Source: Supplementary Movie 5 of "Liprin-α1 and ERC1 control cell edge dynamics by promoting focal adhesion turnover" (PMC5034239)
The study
The authors ask how two interacting scaffold proteins, liprin-α1 and ERC1, act at the edge of cultured cells, and whether they have a role in focal adhesion dynamics, integrin traffic and cell migration. They use protein silencing, liprin-α1 mutants and live imaging.

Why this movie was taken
It looks at ERC1, Rab7-positive endosomes and focal adhesions together in one living cell, with no silencing or mutant. A COS7 cell on fibronectin coexpresses GFP-Rab7 (endosomes), mCherry-ERC1 (scaffold protein) and Cerulean-Zyxin (focal adhesion marker). The colours are presumably green for Rab7, red for ERC1 and blue for zyxin; the movie legend does not state them. It is a single merged panel. Imaging is by TIRF with an evanescent field depth of 90 nm, so only signal at or very near the ventral plasma membrane is seen. One image was taken every 15 s; the file has 14 frames and no printed clock. Scale bar 20 µm.

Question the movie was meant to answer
Where are Rab7, ERC1 and zyxin found relative to one another at the bottom surface of a living cell, and how does each signal behave over time?

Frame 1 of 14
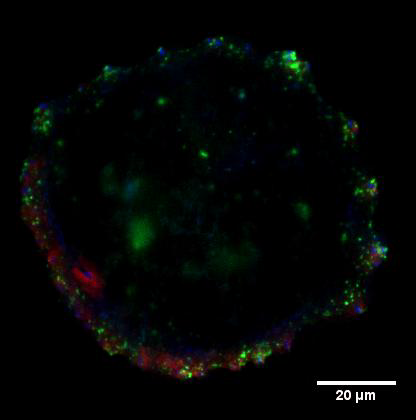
This COS7 cell has spread on fibronectin and concentrates its adhesion plaques, ERC1 and most ventral Rab7 endosomes in a narrow peripheral belt; about 80% of the Rab7 puncta lie within 6 µm of the edge. Zyxin marks focal adhesions, the integrin-based plaques that couple actin to the matrix and must be built and dismantled for the edge to move. ERC1 is a cortical scaffold that binds liprin-α1; in other work such scaffolds form patches around adhesions that capture microtubule ends and support exocytosis [PMC4995097]. Rab7 normally marks late endosomes, many of them perinuclear and bound for lysosomes, so finding Rab7 at the ventral edge raises the question of whether these endosomes serve adhesion turnover or integrin traffic.

At this moment the cell is unevenly organised, assuming the presumed channel assignment. ERC1 fills a band several micrometres wide along one continuous arc, plus a patch just inside it that surrounds a zyxin spot and drops sharply on it, suggesting that ERC1 lies around adhesions rather than within them. Elsewhere zyxin sits in small corners of a scalloped margin, probably pulled inward between anchor points. A run of these corners beyond one end of the arc carries small ERC1 patches beside zyxin, while the corners on the far side have almost none. Small Rab7 puncta crowd arc and corners alike: nearly half of those near the edge overlap ERC1, which covers only about a quarter of that zone, but only about one in six sits within 1 µm of a zyxin plaque centre. The central base shows only scattered Rab7 spots and blurred patches, since deeper endosomes escape the 90 nm field. One frame cannot show whether the edge is advancing.

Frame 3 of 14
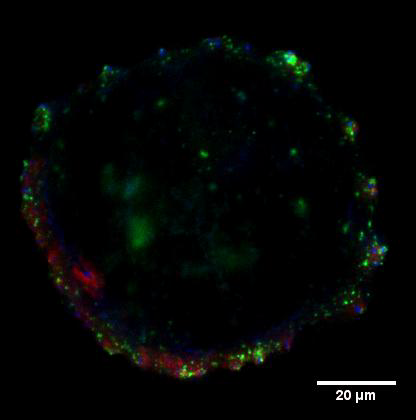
Over these 30 s the adhesion and scaffold framework holds still while the endosomes around it keep moving. The zyxin plaques keep their places at the scalloped corners, and ERC1 keeps its broad arc and its patch around the inner zyxin spot, so neither protein is visibly assembling or dispersing, and the edge neither advances nor retracts measurably.

Rab7 puncta rearrange within their clusters. At the brightest adhesion corner, a continuous Rab7 mass resolves into a compact focus and separate spots, and beside another corner a bright punctum appears at its inner side. A larger Rab7 body just inside the margin shifts about 2 µm, then pauses. In contrast, a punctum near an ERC1-flanked zyxin corner stays put throughout, perhaps held there. This mix suggests transport with local capture, probably along microtubules, but 15 s sampling cannot reliably track small puncta, and some may simply enter or leave the 90 nm field.

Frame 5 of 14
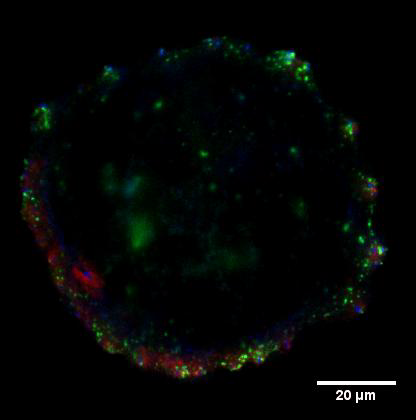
The endosomes keep exchanging around a fixed adhesion and scaffold framework: over another 30 s the zyxin plaques and the ERC1 arc hold their places, and the margin shows no clear advance or retreat. ERC1 still encircles the inner zyxin spot, so this arrangement outlasts the rearrangement of nearby Rab7 endosomes.

Rab7 redistributes differently from place to place. At the brightest adhesion corner, its compact focus dims step by step, leaving the zyxin there easier to see, while separate bright puncta stand out beside the neighbouring plaque. Along one stretch of the ERC1 arc Rab7 puncta thin out, yet farther along the same band they gather more densely near a zyxin spot. ERC1 abundance alone therefore does not predict where Rab7 collects; local capture and release, probably combined with microtubule transport, would fit better. Farther inside, a diffuse Rab7 patch fades in place, perhaps because that endosome is lifting out of the evanescent field.

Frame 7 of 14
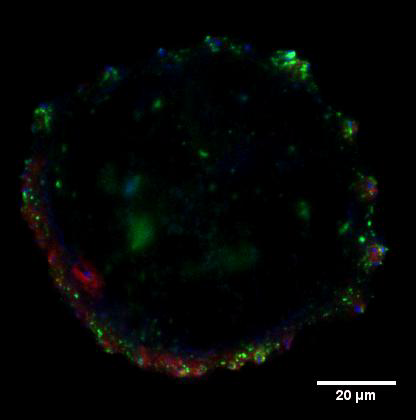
The cell keeps its adhesions and ERC1 platforms in place while Rab7 endosomes gather at some sites and leave others. Zyxin plaques and the ERC1 arc stay put, and ERC1 still surrounds the inner zyxin spot. At one scalloped corner Rab7 thins slightly, by about a tenth overall, so ERC1 around the zyxin shows more clearly. Yet just inside this corner one punctum stays within about 0.3 µm and brightens by about 40%, as if Rab7 membrane were collecting at a single waiting site or settling closer to the ventral membrane. On the ERC1 arc, by contrast, Rab7 now partly encircles a zyxin spot. At the brightest corner, Rab7 forms short streaks beside zyxin, so its earlier dimming was not lasting depletion.

Farther inside, one Rab7 spot fades in place over both intervals while a blurred one elsewhere becomes brighter and more compact. Opposite changes of this kind argue against bleaching or focus drift as the sole cause; endosomes probably move vertically through the evanescent field. Rab7 therefore turns over faster than the adhesions beside it, but no endosome arrival is followed by visible zyxin loss.

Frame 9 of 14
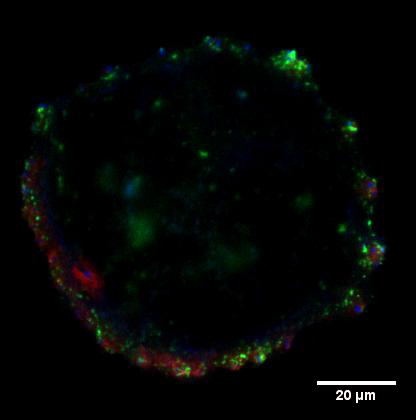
The cell goes on delivering Rab7 endosomes to some adhesion sites and losing them from others, while zyxin plaques, the ERC1 arc and the ERC1 collar around the inner zyxin spot stay where they were.

The clearest case is an ERC1-flanked zyxin corner. A bright Rab7 punctum just inside it gives way to several smaller spots within 15 s, and by the next image a bright focus abuts the inner side of the ERC1 patch, about 2 µm nearer the adhesion. The endosome may have broken up or moved in and been captured, but 15 s sampling cannot prove it is the same one. Another punctum between this corner and its neighbour stays put, so movement is selective. At the next corner but one, Rab7 condenses beside zyxin, and at the brightest corner its streaks become a denser granular cluster, while another corner's Rab7 thins.

Zyxin persists at these Rab7-rich corners, so endosome accumulation does not trigger immediate disassembly here.

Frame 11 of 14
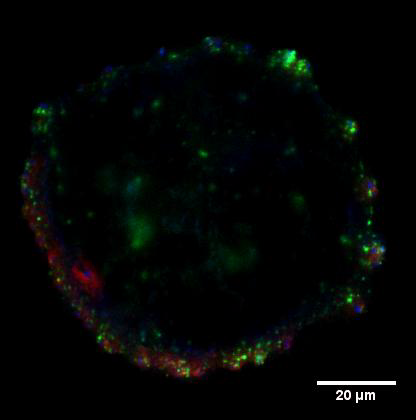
The cell appears to keep some Rab7 endosomes beside an adhesion while others are still on the move, and zyxin and ERC1 again hold their places. At the ERC1-flanked corner described last time, the bright Rab7 focus stays against the inner side of the ERC1 patch through both intervals, wandering by only about 1 µm, which favours retention there over a chance passage. A larger Rab7 body farther inside moves about 2 µm along the margin, then about 1 µm as it dims and stretches, drawing level with this corner but not reaching it. That slowing fits intermittent microtubule transport, though the tracks are unlabelled.

At the next corner, scattered Rab7 spots give way to one compact focus about 3 µm inside the zyxin plaque, perhaps by clustering, fusion or a new arrival. At the brightest corner, the granular cluster resolves into two lobes, one overlapping zyxin, while Rab7 thins at another corner. Toward the cell centre, the spot that had faded in place, and had vanished by the last note, reappears within about 0.5 µm of its old site. An endosome lifting out of the evanescent field and sinking back explains this better than departure and replacement, so not every loss of Rab7 signal is transport. The plaques show no matching loss, so local gathering of Rab7 still does not predict adhesion disassembly on this timescale.

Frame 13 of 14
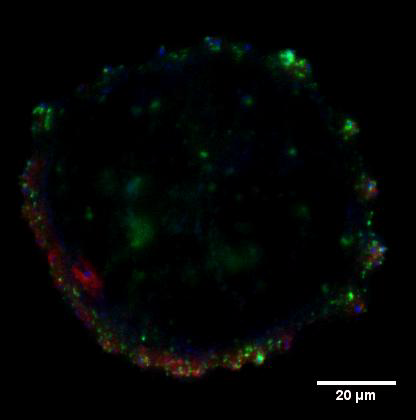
The cell now releases Rab7 from one adhesion site while keeping it at others, so retention looks temporary and local. At the ERC1-flanked corner, the bright Rab7 focus that had stayed against the ERC1 patch shifts slightly inward and dims, then leaves only small spots, although ERC1 and zyxin there persist. An intact scaffold is therefore not enough to hold it; it may have detached, fragmented or left the evanescent field. The larger Rab7 body nearby stays level with this corner without reaching it.

At the next corner, the compact Rab7 focus remains 3–4 µm inside the zyxin plaque, so it was not a passing endosome. Near the end of the ERC1 arc, granular Rab7 condenses into a bright focus overlapping a zyxin spot while puncta beside it thin. At the brightest corner, the zyxin-overlapping lobe persists as the other fades. The zyxin plaques and ERC1 collar still show no matching change, so Rab7 traffic remains faster than adhesion or scaffold remodelling.

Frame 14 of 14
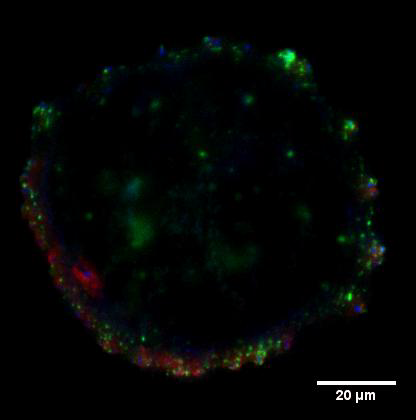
The cell ends the 3 min 15 s sequence still reshuffling Rab7 endosomes around adhesions and ERC1 platforms that have barely changed. Near the end of the ERC1 arc, the Rab7 focus that had condensed over a zyxin spot loosens within 15 s into a cluster of puncta. Its peak drops by about 40% while the Rab7 in that area falls by only about a tenth, so the endosomes mostly spread apart rather than left, and the zyxin spot stays in place.

Retention differs between sites: the compact focus about 3–4 µm inside its plaque stays within about 0.6 µm and as bright as before, and the lobe overlapping zyxin at the brightest corner persists. The larger Rab7 body rounds up from its stretched form and shifts about 1 µm inward, away from the ERC1-flanked corner, so its earlier approach did not end in visible docking. Fine detail has softened slightly in all three markers, so a loss of faint puncta now could be focus drift.

Zyxin and the ERC1 collar show no matching change. ERC1 and adhesions thus share a stable peripheral zone that Rab7 endosomes visit, but this movie cannot show whether ERC1 recruits them or whether they carry integrins.

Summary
This COS7 cell keeps adhesion plaques and ERC1 scaffold in one narrow ventral edge zone, where Rab7 endosomes come, linger and leave. Over 195 s (assuming the presumed channel assignment), zyxin plaques held their places at the scalloped corners and in the ERC1 arc. ERC1 kept its arc, its small corner patches and its collar around an inner zyxin spot, and the cell's outline area changed by less than 1%. A steady pattern need not mean fixed molecules: in migrating MDA-MB-231 cells, ERC1 in such edge platforms recovers after bleaching with a half-time near 20 s [PMC6753080].

Rab7 puncta rearranged between 15 s images. At the brightest corner, a mass at 0 s broke up by 60 s, became a granular cluster by 120 s, formed two lobes by 150 s, and ended with one lobe dominant over zyxin. At an ERC1-flanked corner, a bright punctum that had brightened just inside was replaced by a focus beside the scaffold from 120 to 150 s, which dispersed by 180 s. At the next corner, a compact focus visible by 150 s persisted to 195 s. Intermittent microtubule transport with temporary capture probably explains this mix, but microtubules were not labelled. Vertical movement contributes too: one inner spot vanished by about 105 s and returned within about 0.5 µm by 150 s. No general zyxin loss followed Rab7 gathering.

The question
The movie answers this partly. All three markers share the peripheral zone. ERC1 surrounds or flanks zyxin. About half of the Rab7 puncta near the edge overlap ERC1, which covers only a quarter of that zone, while fewer than a quarter of all puncta lie within 1 µm of a zyxin plaque centre (frames 1, 5, 9 and 14). The zyxin and ERC1 patterns are stable throughout; Rab7 is dynamic, with temporary retention (frames 9 to 14). Rab7 does not simply follow ERC1 abundance, because the brightest Rab7 corner has only weak ERC1 signal and the strong inner collar has almost no Rab7.

The movie does not show whether ERC1 recruits Rab7, whether these endosomes carry integrins, or whether they promote adhesion turnover. In the same study's Movie 7, the one ERC1-silenced cell shown still gathers Rab7 at its edge, so ERC1 may shape rather than permit this. Here one merged, overexpressing cell is sampled too slowly to track small puncta; depth changes can mimic arrival or departure, and fine detail softens slightly late in the sequence.

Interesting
The ERC1 collar around the inner zyxin spot stays nearly free of Rab7 in every frame, despite strong ERC1. Endosome capture may need another factor, or an edge position. I am confident of the pattern, not the cause. Imaging liprin-α1 and microtubules together, then silencing ERC1, would test this.

One Rab7 punctum on the concave margin between two corners stays within 1 µm, and one spot near the cell centre within 0.5 µm, from frame 1 to frame 14. They may be tethered away from large plaques. The longer enlargement of this cell (Movie 6) shows the margin punctum later dimming and disappearing, so that hold is temporary. Confidence is moderate, since replacement between images is possible. Faster imaging, photoactivated Rab7 and microtubule depolymerisation would test it.

A faint zyxin band follows the inner border of much of the ERC1 arc. It might mark actin bundles that limit the ERC1 zone, or just cytosolic signal or bleed-through. Confidence is low. Actin labelling, single-channel controls and myosin inhibition would distinguish these.

